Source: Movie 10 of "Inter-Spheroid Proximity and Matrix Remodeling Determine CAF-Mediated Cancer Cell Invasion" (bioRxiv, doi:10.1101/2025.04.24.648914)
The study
The authors embed spheroids of MCF7 human luminal breast cancer cells and 19TT human breast cancer-associated fibroblasts (CAFs) in 3D collagen-I gels. They use time-lapse imaging to study how the two cell types and the collagen matrix affect each other, with or without the broad-spectrum matrix metalloproteinase inhibitor Batimastat (BB-94).

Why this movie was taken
It is the vehicle control (no BB-94) for the heterospheroid experiment, in which about 500 MCF7 and 500 CAF cells are mixed in one spheroid by the hanging drop method and embedded in collagen (3 mg/ml). Red: MCF7 cells (mCherry). White: CAF nuclei (H2B-GFP). Green: collagen fibres, imaged by confocal reflection. Single panel; the printed clock runs from 0 h to 48 h. Time 0 is about 1 h 10 min after seeding. The methods give 2 h intervals, but the file has 49 frames, which suggests about 1 h per frame. Scale bar 100 µm. Whether this is one plane or a projection is not stated.

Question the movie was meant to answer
What do the cancer cells, the CAFs and the surrounding collagen do over 48 h in a mixed spheroid without inhibitor?

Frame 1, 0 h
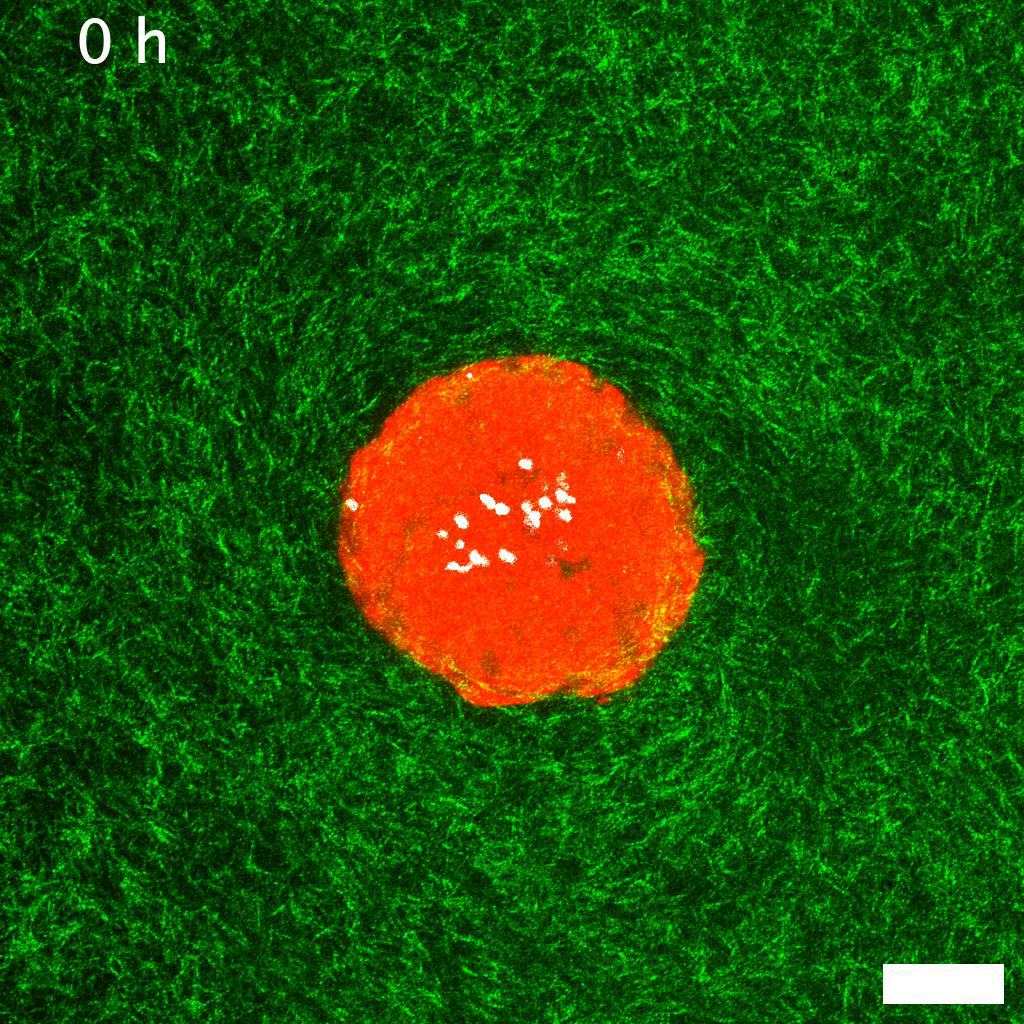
This mixed spheroid pairs MCF7 cells, luminal carcinoma cells known to hold together through E-cadherin and to invade collagen poorly alone, with CAFs, contractile mesenchymal cells that grip collagen through integrins, pull on it with actomyosin and cut it with matrix metalloproteinases. The surrounding collagen-I is both barrier and track: its fibres can be drawn in, aligned or degraded. With no BB-94 present, proteolysis and traction are both available, so the movie asks whether the CAFs leave, whether the cancer cells follow, and how the matrix changes.

At the start the two populations are already sorted. MCF7 cells form a compact, smooth-edged mass about 290 µm across, while most visible CAF nuclei cluster in its core, with only one or two at the rim. Such sorting probably arose during hanging-drop aggregation, through differences in adhesion and cortical tension. Far fewer than 500 CAF nuclei are visible, perhaps because an optical section samples only some of them.

No cell has visibly invaded. The distant collagen is a roughly isotropic mesh, but fibres close to the spheroid tend to run around its circumference. That probably reflects gel polymerising around a solid body, although early pulling during the first 70 minutes cannot be excluded. Radial fibre tracks, a sign of sustained traction, are not yet evident.

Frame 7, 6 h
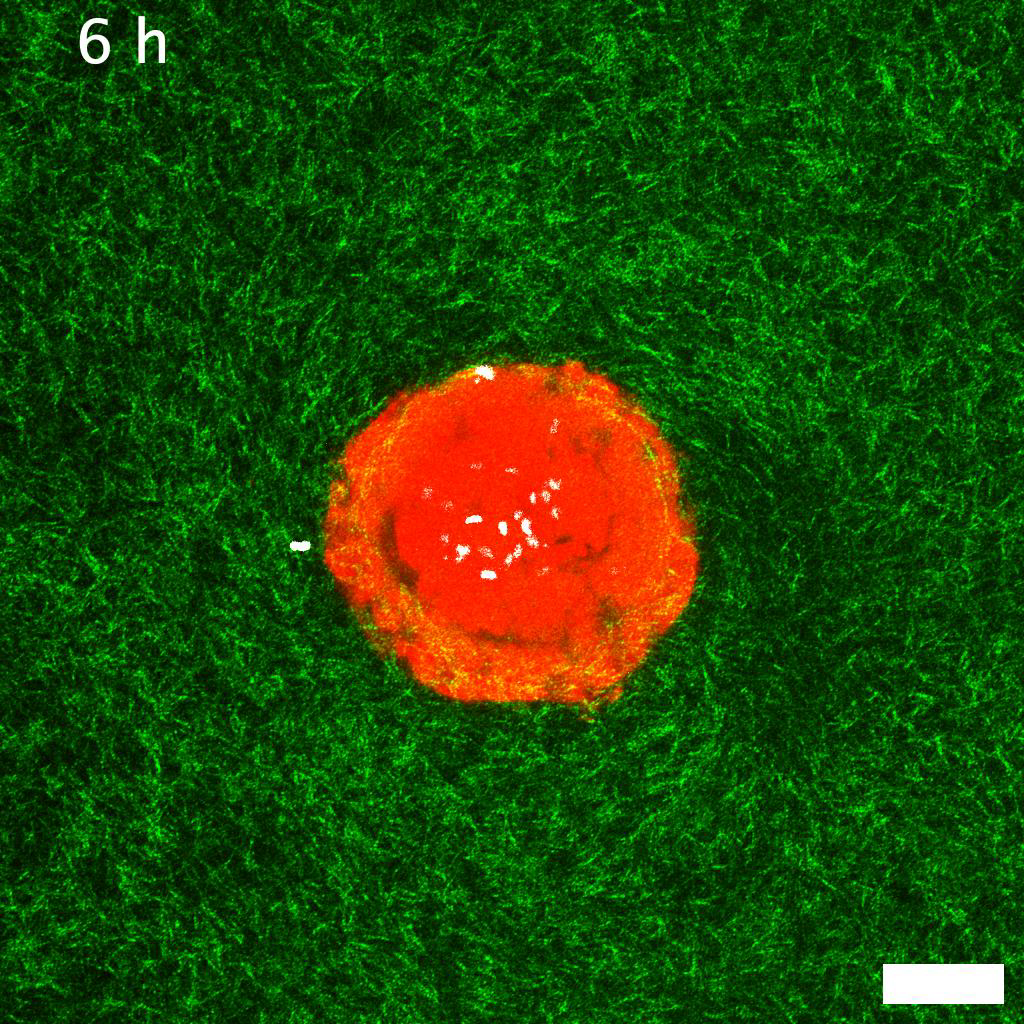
The first CAF has left the spheroid ahead of any cancer cells. Its nucleus stayed near the MCF7 rim for about four hours, elongated there by 5 h, and by 6 h lies about 20 µm out in the collagen, having covered roughly 25-30 µm in the last hour. That pattern suggests slow engagement with the matrix, probably integrin grip and local proteolysis, followed by mesenchymal migration. Core CAFs are rearranging too: nuclei spread toward one side from about 3 h, and one reaches that rim by 6 h, though movement between optical planes could contribute.

The MCF7 mass keeps its roughly 300 µm width, so it remains cohesive. Its edge roughens and a few short projections persist, while curved gaps open between core and outer band. These may be unlabelled CAF bodies or loosened contacts. Fibre-like reflection overlaps the widening outer band, suggesting closer collagen contact, or collagen above it.

No MCF7 strand follows the escaped CAF, and no radial collagen bundle marks its path.

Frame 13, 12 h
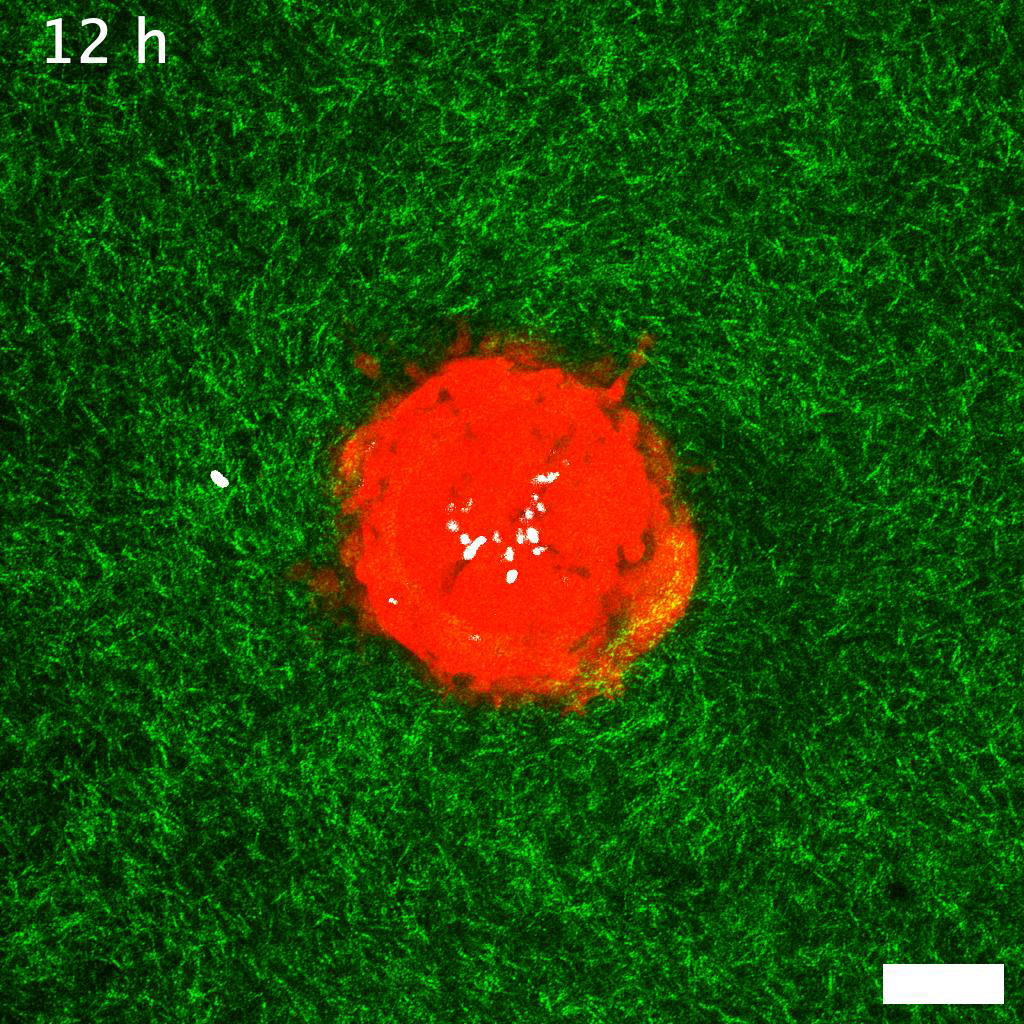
The MCF7 cells have begun to extend into the collagen. Faint protrusions appear along one side of the rim from about 10 h; by 12 h protrusions and dim mCherry-positive bodies lie beside the rim on several sides, and one narrow process reaches roughly 40-50 µm outward. No CAF nucleus marks its tip, but an unlabelled CAF body or an out-of-plane nucleus could still be guiding it. The main mass stays cohesive, so this is early, local probing rather than dispersal.

The escaped CAF migrates outward to about 120 µm from the rim at 11 h, then turns back about 25-30 µm by 12 h. Such reversals fit exploratory mesenchymal movement, with the front switching as adhesions fail or tracks change. The other CAFs stay mostly in the core.

From about 8 h to 12 h, the dense MCF7 region expands into the dimmer, fibre-overlapped band while the outer width barely changes. Cells may be spreading or compacting there, but settling or focal drift could look the same, so my earlier suggestion of closer collagen contact is weakened. The circumferential bias of the nearby fibres starts to weaken, but no clear radial collagen bundles have formed.

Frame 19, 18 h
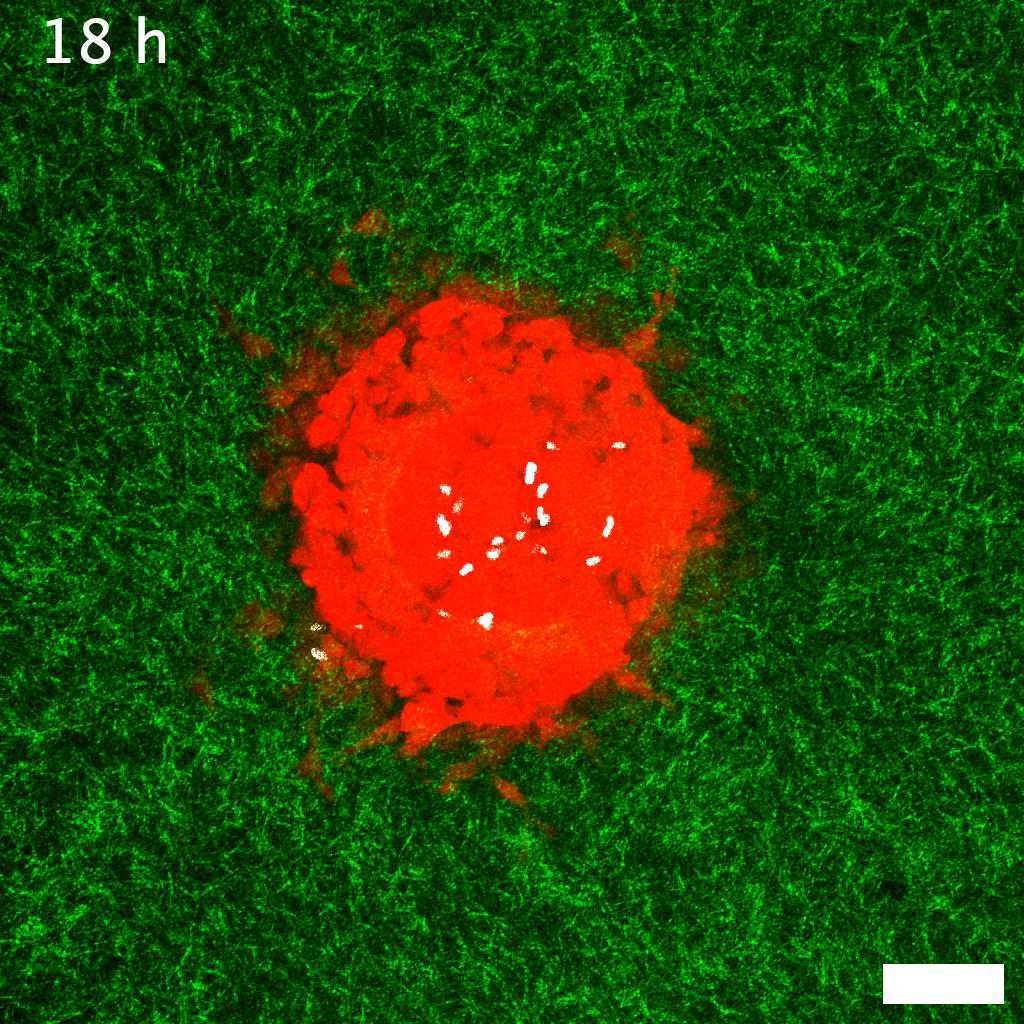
The MCF7 cells now move outward around most of the rim while the escaped CAF comes back. The dense mass widens steadily from about 290 to 340-360 µm. That is roughly 50% more area in six hours, too fast for MCF7 division alone, so spreading or flattening probably contributes. Rounded cells and gaps replace the smoother edge, suggesting looser contacts there. Dim mCherry-positive bodies, some spindle-shaped, lie up to about 80-90 µm out, several seemingly separate, though links out of plane are possible. They have no visible CAF nucleus, but unmarked CAFs could still lead them, or be some of them.

The escaped CAF lingers until 14 h, then moves back obliquely to the rim by 18 h, so it did not pioneer a lasting path; a second nuclear signal beside it may be another CAF or a division. Core CAFs spread from about 90 to 150 µm across, but remain inside.

Collagen looks patchily darker beside the rim, consistent with local degradation or displacement, though fibre tilt or shadowing also weakens reflection. The circumferential fibre bias around the spheroid has largely gone, so the mesh is being rearranged as cells push or pull, without forming radial bundles.

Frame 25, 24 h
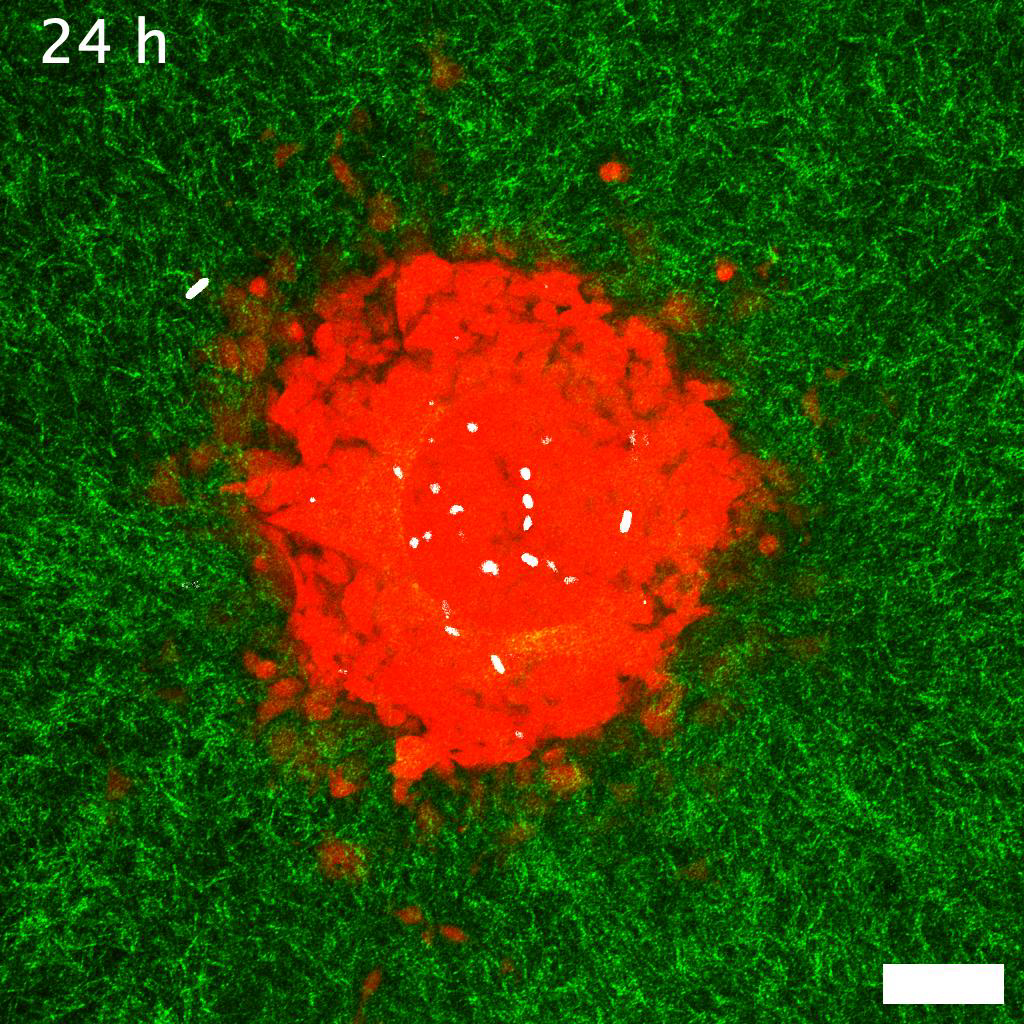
The MCF7 population now disperses as well as spreads. The cohesive mass widens from about 340-360 to 400-420 µm, with gaps between rim cells and pointed projections that suggest active pulling on the collagen. Beyond it, mCherry-positive bodies reach roughly 150-170 µm from the rim, about twice the earlier distance. One apparent track advances about 25-30 µm/h until 23 h, fast for MCF7 cells in collagen, so CAFs may be pulling or guiding it unseen. Some isolated cells are compact and round, perhaps weakly adherent, dividing or dying.

A CAF nucleus appears outside the rim at 20 h, moves outward at roughly 40 µm/h until 22 h, then slows. It sits just ahead of loose MCF7 cells, compatible with leading them, though cancer cells elsewhere advance without a visible CAF. Where the first CAF had returned, one of the two dim nuclei moves out again: it pauses about 30 µm from the rim from 20 to 23 h, then lies roughly 70 µm out by 24 h. It may be the same CAF or its neighbour, so touching the rim does not end a CAF's migration.

Core CAFs spread to roughly 200 µm or more. Collagen remains patchily dark around invading cells, and its fibres no longer run around the spheroid or clearly away from it. That fits local clearing and loosening better than strong long-range alignment.

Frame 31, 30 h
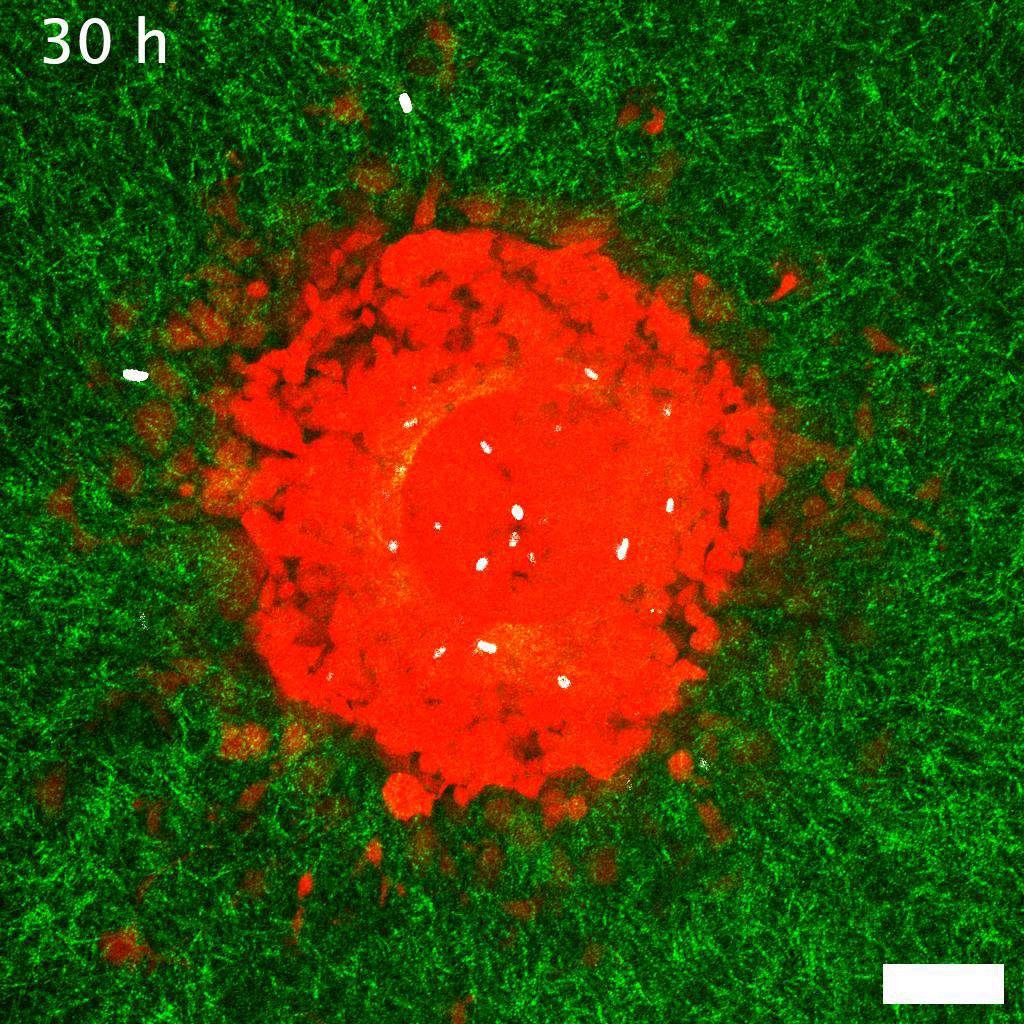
The CAFs now escape repeatedly and move much faster than the MCF7 front. One nucleus emerges at the rim at 25 h and travels about 160 µm nearly straight outward by 29 h, then is lost from view. Another emerges by 26 h, pauses, and reaches about 100 µm beyond the rim by 30 h. Behind it, an elongated MCF7 cell projects from the rim along much the same route, consistent with following a CAF-made path, as MCF7 cells follow fibroblasts in other mixed spheroids (PMC8375131). The nucleus that left the site of the first CAF's return is about 100 µm out at 25 h, then hardly moves until 29 h. The other CAF already outside reaches about 130 µm, comes back to about 80 µm by 27 h and stalls. Escape is therefore saltatory and reversible.

The MCF7 mass keeps spreading at a nearly unchanged pace, to about 450-490 µm, as gaps open between its rim cells. The farthest mCherry-positive bodies lie roughly 250 µm out. Inside, one CAF moves steadily outward about 100 µm in six hours, and the core holds fewer visible nuclei, suggesting that it supplies the escapees.

Collagen reflection strengthens around the old core boundary, perhaps because cells spread above or below compressed gel. At 30 h, fibres fan out behind the second escapee along its path, where they had no common direction before, which suggests traction. The straight path of the first escapee shows no such alignment.

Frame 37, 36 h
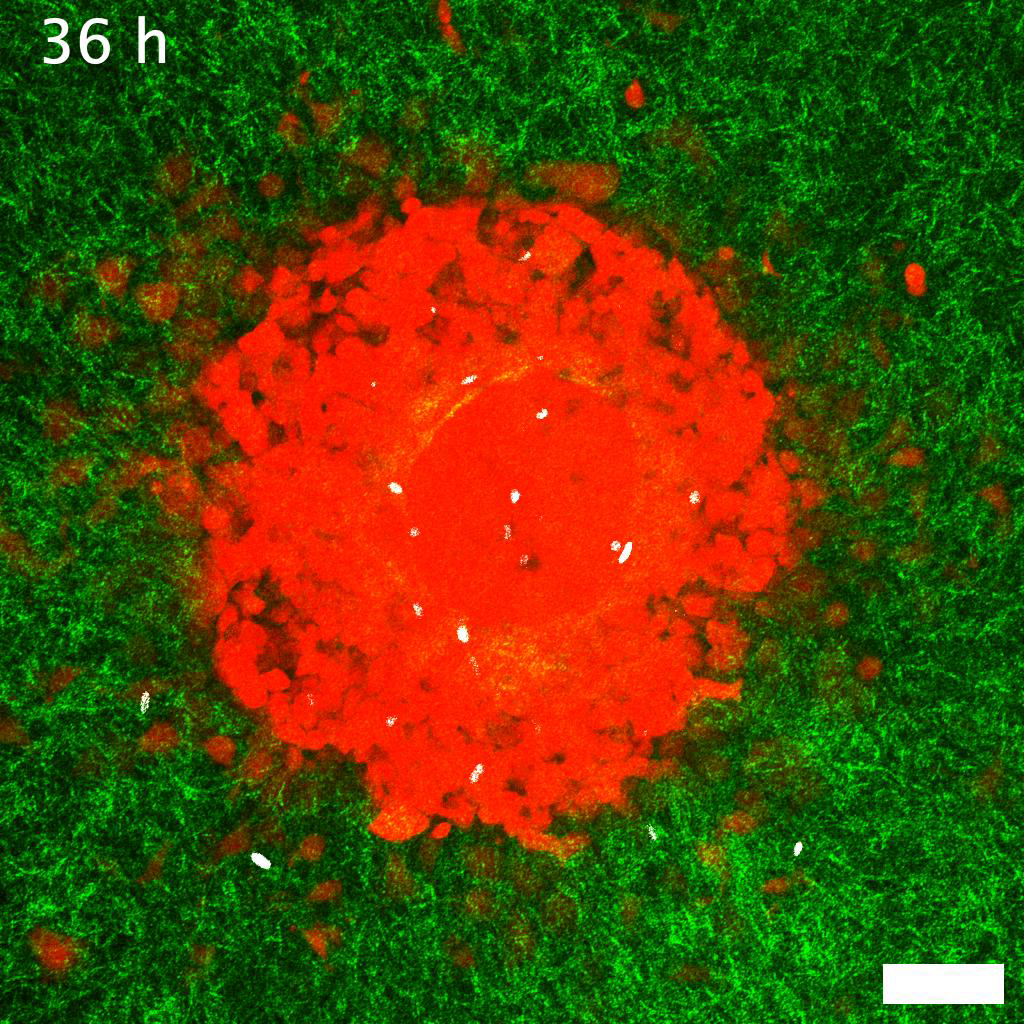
The CAFs now range widely through the collagen, while the MCF7 mass follows by slower collective spreading. Two CAFs ahead of the rim at 30 h leave the field by 33 h, moving about 30-60 µm/h. Another seems to emerge at 33 h, covers roughly 120 µm in two hours, then slows. A CAF entering view at 32 h instead travels about 160 µm around the spheroid, so migration alternates between escape and circling. Inside, one nucleus shifts about 60 µm from core to core boundary, while others barely move.

The MCF7 mass widens to about 490-530 µm, its edge advancing only 4-5 µm/h. The elongated cell behind the escaping CAF leaves the rim at 31 h and stretches roughly 40 µm further along the same path by 32 h, while the fibres there stay aligned. Following is therefore plausible but brief: by 34-35 h the cell has faded and rounded fragments or cells remain, and the fibre alignment has weakened. Because the inner disc keeps its size while the gapped outer zone grows, MCF7 cells may be spreading along a gel or dish surface, with the dim bodies at another depth.

Collagen brightens beyond one side of the rim where CAFs have appeared. Local pulling could do this, but the rise reaches the edge of the field and had begun there by about 27 h, before visible CAFs moved into it, so unseen cells or a tilting gel also fit.

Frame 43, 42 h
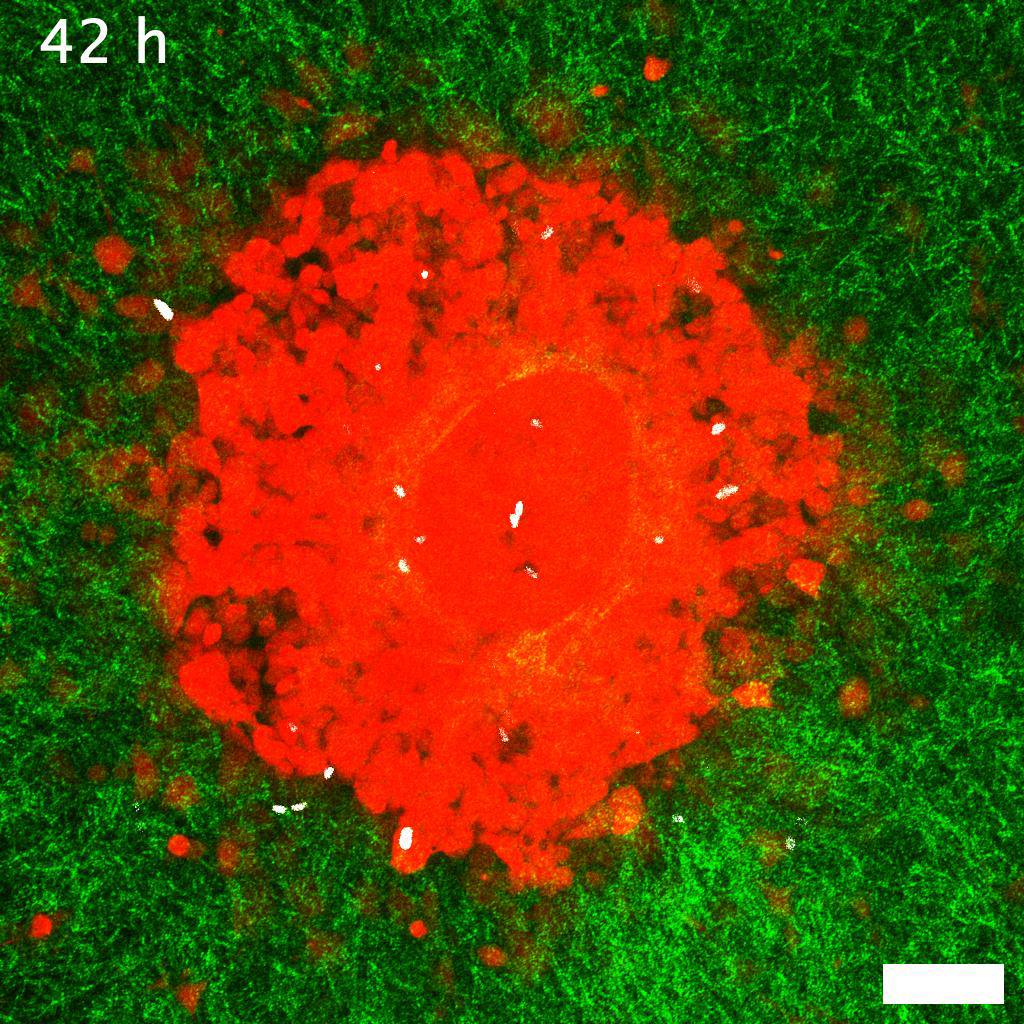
The MCF7 mass keeps spreading as a connected sheet-like zone, and the CAFs shuttle around it rather than leading one outward stream. The mass widens to about 550-610 µm, its edge advancing on average at about 4-5 µm/h, the same pace as before. Gaps deepen between its outer cells, yet most stay linked, consistent with weakened but retained cell-cell adhesion.

A CAF that appears outside the rim at 38 h leaves the field by 42 h. A second nucleus, first seen nearby at 40 h, instead returns about 90 µm to the rim within two hours; the two could be daughters of one division or separate arrivals. CAFs elsewhere outside the spheroid probably divide: one nucleus gives way at 41 h to two small bright spots about 18 µm apart, and another becomes two-lobed at 40 h and is two nuclei by 42 h. So CAFs appear to multiply in the gel as well as migrate. Another CAF reaches an MCF7 lobe by 39 h and stays near its tip as the lobe advances, so the two cell types may be moving there together.

Collagen brightens further between one side of the rim and a CAF that hardly moves for much of this time. Local pulling and compaction remain possible, but the bright zone still extends to the edge of the field, and fibre tilt also affects reflection.

